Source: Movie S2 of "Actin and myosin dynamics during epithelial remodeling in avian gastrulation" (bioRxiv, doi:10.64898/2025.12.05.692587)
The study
The authors made transgenic Japanese quail lines reporting actin and myosin, and film living embryos cultured outside the egg at 38.5 °C to study how the actomyosin cytoskeleton behaves while epithelial cells rearrange, divide or leave the epithelium during gastrulation.

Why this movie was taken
It is part of the description of cell rearrangement in the epithelium at the posterior margin of a stage HH 2 embryo, where the primitive streak forms. The embryo is untreated. It expresses Myosin-tdTomato (myosin regulatory light chain, magenta) and LifeAct-mNeonGreen (F-actin, green). Four panels show the same field, top to bottom: merge; myosin in grayscale (here inverted, dark = signal) with coloured dots from manual tracking of individual cells; myosin; actin. White arrowheads at the start mark junctions of interest. The printed label "T1 transition" refers to exchange of neighbours between cells. Frames are 18.6 s apart; the clock (hour:min:sec) runs from 00:00:00 to 00:30:41. Scale bar 10 µm. The anterior–posterior direction is not labelled in the frames.

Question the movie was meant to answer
How do actin and myosin at cell junctions behave over time, and how does this relate to changes in junction length and in cell neighbours?

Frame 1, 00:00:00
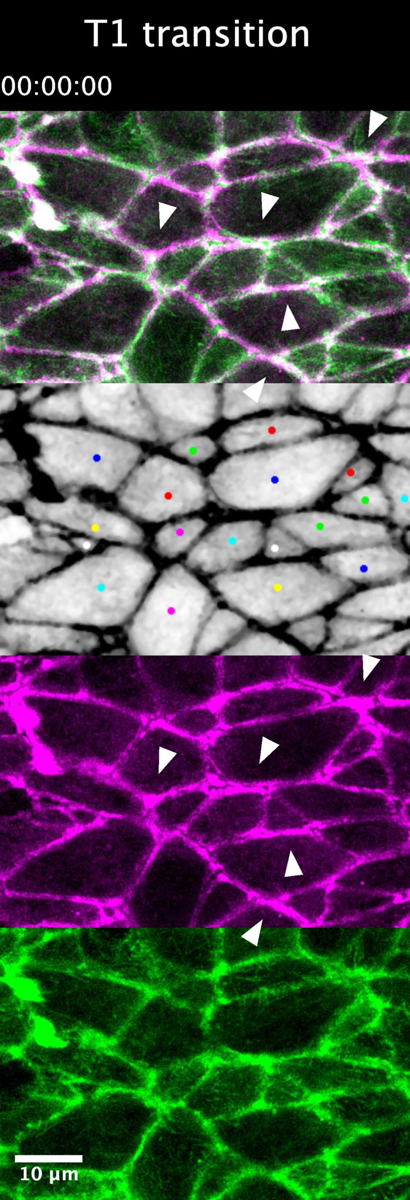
The epiblast here is an epithelial sheet at the posterior margin of the quail embryo, where cells must change neighbours for the primitive streak to form. A belt of F-actin and myosin II lines each cell's apical junctions. Myosin motors pull on actin filaments anchored through cadherin adhesions, so a junction shortens if its tension exceeds the resistance around it. In a T1 transition, a junction shrinks to a point and a new one grows between cells that were previously apart. In chick embryos, myosin-rich cables spanning several cells have been linked to directed intercalation of this kind. Following both reporters on individual junctions will test whether myosin and actin build up before, during or after shortening.

At the start, the tissue is already anisotropic. Many apices are elongated along a shared axis, and myosin is strongest on junctions roughly parallel to it, linking end to end into cables across several cells; the arrowheads mark such stretches. LifeAct outlines nearly all junctions, including transverse ones with weaker myosin, and shows fine filaments across some apices. Apical areas vary widely, and some tracked cells are very small; they could be contracting, newly divided or leaving the sheet. Tension and shortening cannot be judged from one frame.

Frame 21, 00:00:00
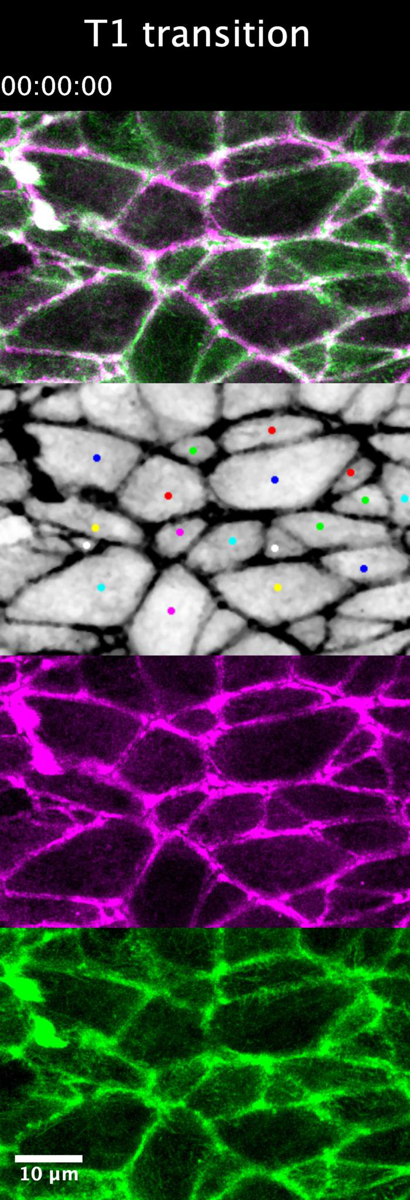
The tissue has not changed, because the clock still reads 00:00:00 and only the arrowheads have gone. Every cell keeps the same neighbours and the same myosin pattern, so this is the baseline for later shortening or neighbour exchange.

The unobstructed view adds one detail about how the cables are built. Along parts of the cable above the large central cell, myosin splits into two parallel strands with a thin dark gap between them. Each neighbouring cell probably contributes its own actomyosin belt, with the two coupled across the membranes by cadherin adhesions, although a very narrow apex squeezed between them could look similar. Myosin is also dense where several junctions meet. Some of that brightness may simply be several belts converging, so it does not by itself show stronger pulling there.

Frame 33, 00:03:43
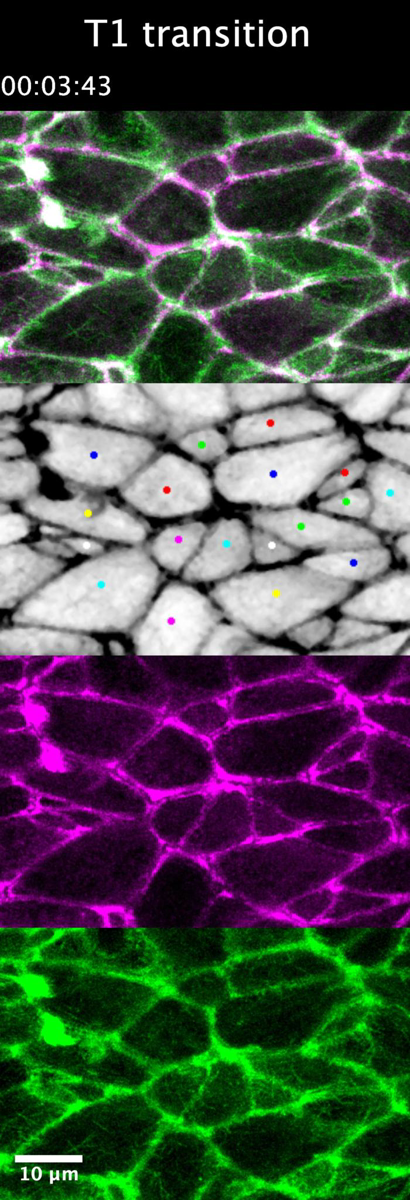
The central cells are narrowing along the cable axis and lengthening across it, the direction expected if pulling along the cables drives convergence. The cell below the junction of the two central upper cells changes from a flattened apex to one about as tall as it is wide, as its border with the large upper cell shortens from roughly 7 to 5 µm. Cells farther along the cable move about 2-3 µm toward it, while rows above and below edge slightly apart.

F-actin and myosin gather where this cable meets the transverse junction between the two upper cells. Myosin on the shortening border rises from about 1.1 to 1.6 times the average for all junctions, while its LifeAct stays level or falls slightly. Motors accumulating on an existing actin belt would explain this; converging belts or folding could also concentrate both reporters.

The small cell and its reshaped neighbour now share a thinner, straighter transverse border, probably a relaxed contact. I see no completed neighbour exchange, so this is shortening, not yet a T1 transition.

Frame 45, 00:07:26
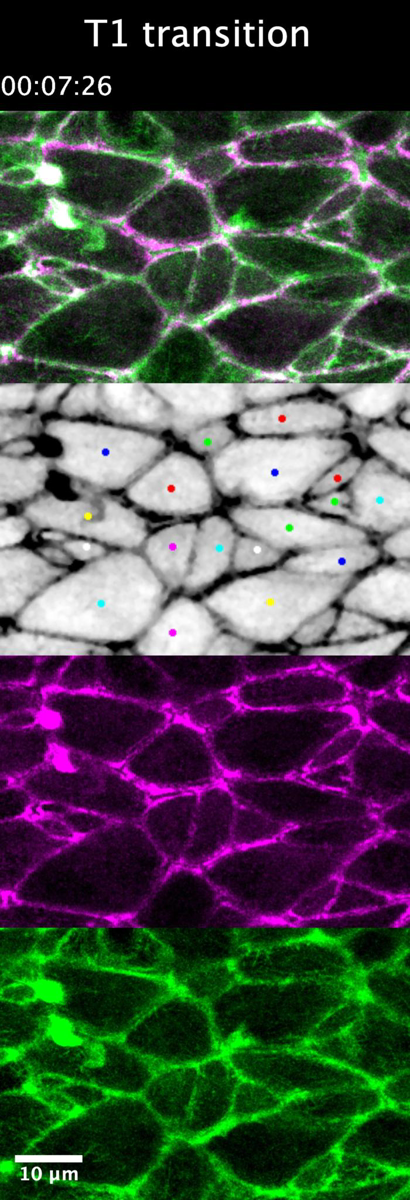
The cable-side contact between the large upper cell and the reshaped cell below it collapses to a point, so the first T1 transition reaches its four-cell stage. That contact shortens from about 5 µm to less than 1 µm, with myosin on it still about 1.5 times the junctional average and F-actin dense at the node. Sustained or repeated contraction of the cable probably closes it, although belts converging on a short contact would also look brighter. I cannot yet see a new junction.

The tissue converges along the cable axis and extends across it: tracked cells at both ends of the field move roughly 1.5-2 µm inward, while the lowest cells shift 1.5-3 µm outward. Below the cable, the small cell and its neighbour become taller, and their straight, myosin-poor shared border turns transverse, as expected for a contact stretched by its surroundings; the pair could also be recent sisters.

By 7:26 an actin-rich patch with little myosin indents the adjacent corner of the large upper cell, perhaps branched actin remodelling it. F-actin also strengthens at the lower vertex, where the two large flanking cells draw closer and a second exchange may be developing.

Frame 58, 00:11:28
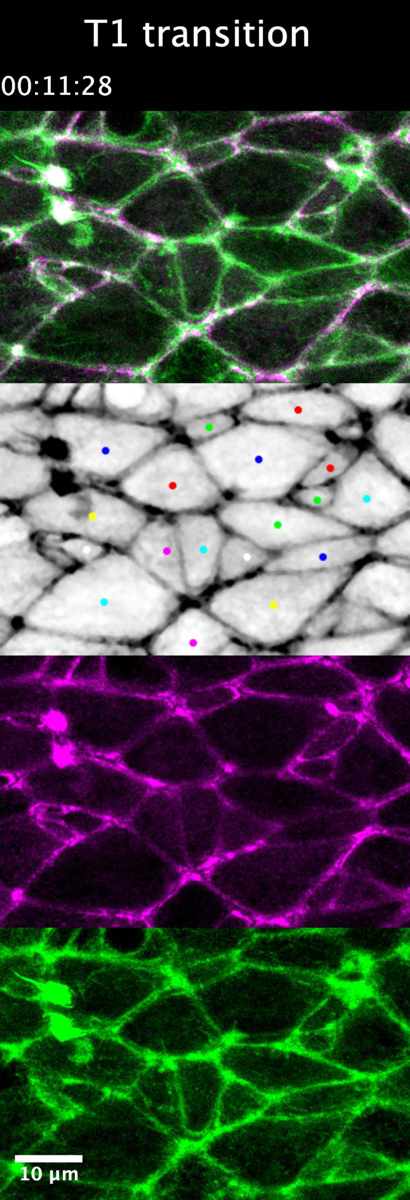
The first neighbour exchange completes on the upper cable. Between about 8:20 and 9:20 the upper cell on the near side meets the long cell lying below the large upper cell, and the reshaped member of the central pair is cut off from the large upper cell. The new contact, across the cable axis, reaches about 3 µm. Around it cable myosin drops sharply between about 8:00 and 10:00 while LifeAct persists. Myosin falls gradually across the whole field, but it stays strong along the lower cable, so motors probably disassemble locally once the old contact has gone, leaving an actin scaffold.

Below the pair, a second exchange approaches. The border to the cell beneath shrinks from about 3 to 2 µm, within the width of its belts, and forms a compact vertex as the pair tapers into wedges and the lower cell withdraws roughly 1.5 µm. Myosin there rises from about 1.3 to 1.9 times the junctional average, as contraction would predict, though converging belts add to it.

Convergence becomes one-sided, with several cells on one flank moving 2-3 µm inward while the opposite flank barely shifts. The actin-rich patch on the large upper cell narrows and largely recedes, suggesting transient corner remodelling.

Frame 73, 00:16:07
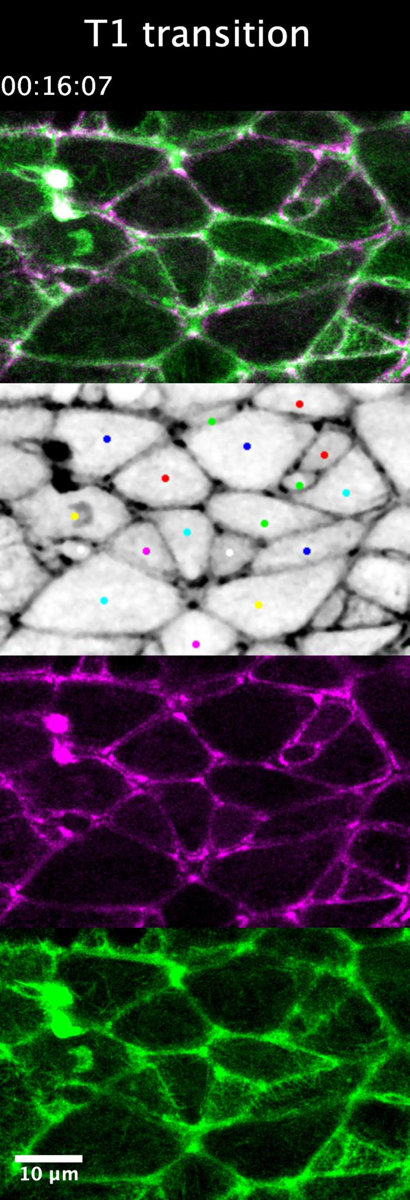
The flanking cells complete the second neighbour exchange. The vertex below the central pair stays a compact star until about 14:30, with myosin at about twice the junctional average; by 15:30-16:07 its myosin resolves into two foci 3-4 µm apart, and a short junction between the two large flanking cells lies across the cable axis, separating the pair from the cell beneath. LifeAct stays dense around this site while myosin thins, including along the adjoining lower cable from about 15:30. This fits contraction closing the old contact and actin supporting the new one.

Other cable contacts collapse too. The small member of the pair loses its border with the upper cell, from about 4 µm at 11:09 to none by 16:07, as myosin there climbs to twice the average. That upper cell is also losing its short border with the small top-row cell, while its contact from the first exchange lengthens to about 4 µm. Convergence continues at about 2-3 µm on the same flank.

Beside the large upper cell, a tiny apex disappears into a node of myosin and F-actin, densest around 12:30-14:30, which then shrinks. This suggests apical constriction, perhaps ingression, though focal shift could hide the cell. A nearby small apex contracts from about 19 to 15 µm² within its myosin ring.

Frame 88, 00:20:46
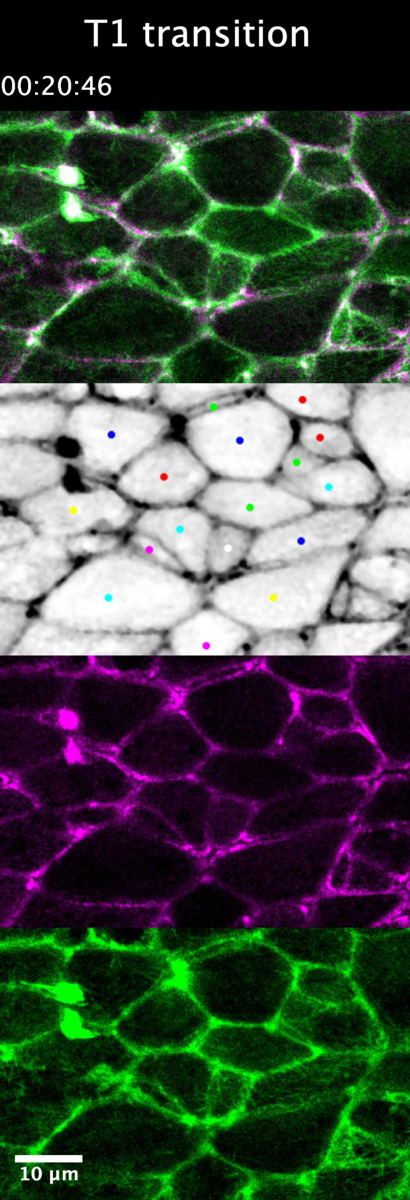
The epithelium resolves two more neighbour exchanges. The small cell of the pair, already cut off from the cell above, is closed over as the flank cell beside it meets the central wedge by about 17:40; their contact reaches about 4 µm by 20:46. The small apex falls from about 58 to 24 µm² and becomes an actin-rich sliver, either squeezed by neighbours or constricting to leave.

At the upper node, the large upper cell meets the next cell along its row, over a contact of only about 3 µm. F-actin swells there into the large cell's corner between 17:40 and 19:50, then recedes. Myosin is dense in the core of this node but not in the swelling's outer part, so protrusive actin may be spreading around a contractile core.

The two large flanking cells hold their contact at about 4 µm. Myosin is concentrated at its upper end around 17:40, while LifeAct fills it and then thins. Farther along, the border between a small cell and the large upper cell shortens from about 7 to 3 µm as its myosin rises to more than twice the average. The small apex next to it loses its tight myosin ring and widens to about 22 µm², so its constriction relaxed.

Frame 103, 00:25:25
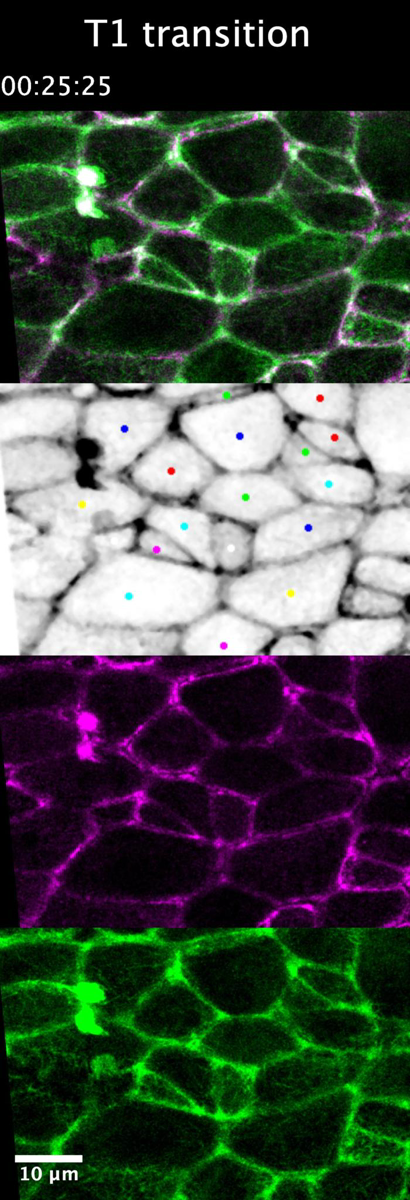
The exchanged contacts now lengthen. The two large flanking cells extend theirs from about 4 to 5.5 µm, with LifeAct lining it and myosin broken into separate foci, still near the junctional average. The upper-cable contact grows from about 5 to 7 µm and loses relative myosin while F-actin stays above average. By contrast, the short contact gained at the upper node keeps strong myosin and stays near 3 µm. Contacts thus seem to lengthen where motors are sparse or patchy, although myosin fades across the whole field.

Farther along, a small cell loses its border with the large upper cell by about 25:00, closing over dense myosin and F-actin. Two flattened cells above the exchange shorten by about 2 µm along the cable axis, grow deeper across it and edge 1.5-2 µm away, so convergence continues by cell-shape change too; the common 2-3 µm sideways shift of the lower row is mostly sliding or drift.

The sliver beside the central wedge persists at about 25 µm² with myosin on its borders. Its tiny neighbour fades around 21:42-22:56, then returns, probably as focus recovers. A round F-actin body with little myosin remains on the adjacent flank cell, where it has been since about 4:30; blebs usually cycle within about a minute (PMC4632591), so an actin cup or cell fragment fits better.

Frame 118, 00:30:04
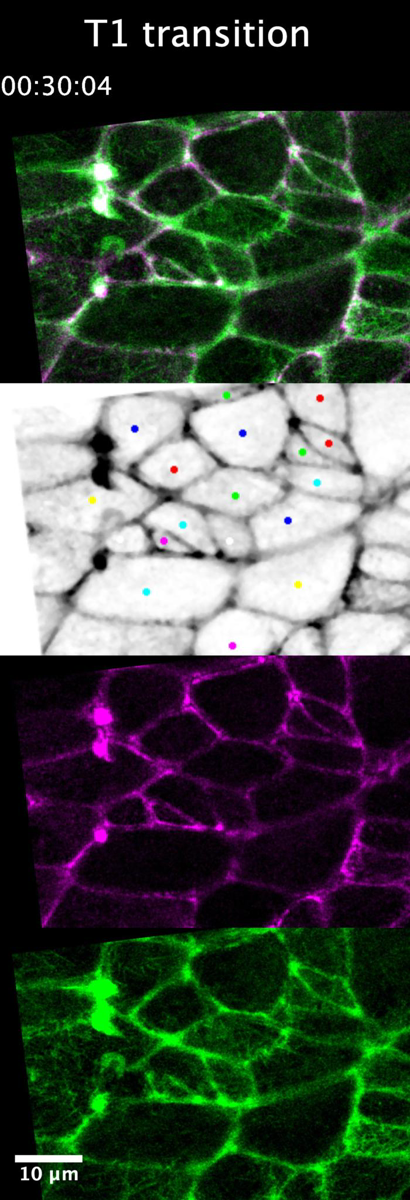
The central cells are now shrinking their apices as the tissue converges. Between 25:25 and 30:04 the upper cell and the central wedge each lose about a fifth of their apical area, the sliver falls from about 26 to 15 µm², and several cells farther along lose 10-25%, while the two large flanking cells change by less than 3%. The middle row moves inward about 3 µm on one flank and 1-1.5 µm on the other, but rows do not move apart, so lost area rather than extension absorbs this convergence; tilt or a changing focal plane could exaggerate it.

The flanking cells' contact grows to roughly 7 µm. Its myosin falls by about a third within two minutes, by 27:30, while LifeAct holds steady and other junctions barely change, so motors leave this contact specifically. The upper-cable contact reaches about 9 µm, also myosin-poor.

A compact focus rich in myosin and F-actin forms at the corner of one flanking cell around 27:00 and persists, either a local constriction or an extruded fragment. From about 28:00 the cell above the central group gains a spiky apical F-actin mesh without matching myosin, suggesting protrusive or weakly contractile apical actin, although a shallower focal plane could expose it. The round actin body keeps its horseshoe shape.

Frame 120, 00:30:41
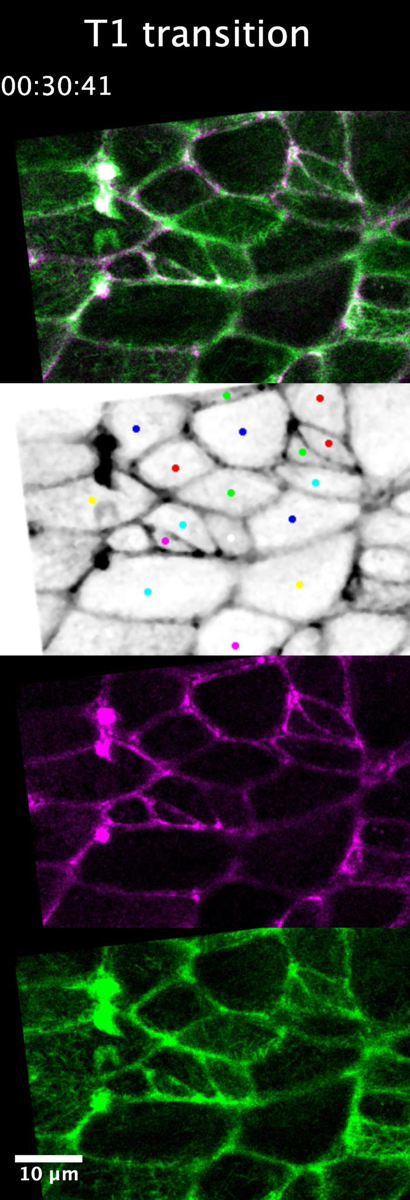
The exchanged contacts simply hold over these last 37 seconds. The two large flanking cells keep their roughly 7 µm junction and the upper-cable contact its roughly 9 µm, both lined by LifeAct with little myosin, and tracked cells move less than 1 µm without changing neighbours. The spiky F-actin mesh persists in the cell above the central group, again without matching myosin. The sliver beside the wedge remains open at about 14 µm², with myosin along its borders.

Across the movie, several cable contacts collapsed as their myosin rose relative to other junctions; the two replacements that grew longest later lost myosin and kept actin, whereas the upper-node contact stayed myosin-rich and short. That fits myosin-driven shortening followed by growth where myosin falls, with surrounding cells probably helping to stretch the new contacts. Without measured or perturbed tension, this shows the sequence but not that myosin caused it, especially as converging belts also brighten a collapsing vertex.

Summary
The epiblast converges by exchanging neighbours across myosin-rich cables while adhesion holds the sheet together. At 00:00:00, cells are elongated along multicellular cables, and F-actin outlines nearly every junction. The first exchange is on the upper cable: the contact between the large upper cell and the cell below shortens from about 7 µm to a point by 07:26, and a replacement opens at 08:20-09:20, reaching about 9 µm by 30:04. The second lies below the central pair: its contact becomes a compact actomyosin vertex by about 09:00, the flanking cells meet at 15:30-16:07, and their junction grows to about 5.5 µm by 25:25 and 7 µm by 30:04. Two more follow around 17:00-18:00, one at the upper node and one beside the small cell of the pair, whose apex shrinks from about 60 to 14 µm² by the end. From about 25:00 several central apices shrink, so convergence then comes with area loss rather than extension. Contraction probably closes old contacts, while surrounding forces and actin-supported adhesion probably extend new ones; tension was not measured.

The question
The movie answers this partly. Shortening contacts gain myosin relative to the other junctions: from about 1.1 to 1.6 times average on the upper cable (00:00:00-07:26), and from about 1.3 to 2.2 times at the contact below the pair (07:26-14:00). F-actin is dense there but changes less. After exchange, the two contacts that grow longest lose myosin, to about 0.8 times average by 27:30, while F-actin stays near average. The upper-node contact instead keeps about twice the average myosin and stays near 3 µm. In chick embryos, junctions aligned with intercalation carry higher, myosin-dependent tension (PMC7033729), which fits this order, but causation is not shown here. Myosin fades by more than half across the field, from bleaching, focus or biology, and converging belts brighten any short contact. Many junctions, aligned to their exchanges and corrected for fading, would be needed.

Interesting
1. The exchanges are linked in space and time. The upper cell of the first exchange also loses the small top-row cell and the small cell of the pair within about eight minutes. One collapse may load the next contact along the cable. The order is clear, the coupling speculative; cutting one cable contact and watching its neighbours would test it.

2. F-actin appears beyond myosin: a transient corner patch (07:26), a swelling around a myosin core at the upper node (17:40-19:50), and a spiky apical mesh (from about 28:00). These could be branched networks that remodel contacts. The mismatch is fairly clear, the function speculative. Arp2/3 reporters and acute inhibition, with z-stacks, would test it.

3. The small cell beside the wedge loses about three quarters of its apex, mostly between 14:50 and 20:46 and again after 25:25, with myosin along its borders at the end. It may be constricting before ingression, or merely squeezed between new neighbours. It is still open at 30:41, so my confidence in ingression is low; longer three-dimensional tracking would show whether its body leaves the sheet, and laser cuts would test its tension.

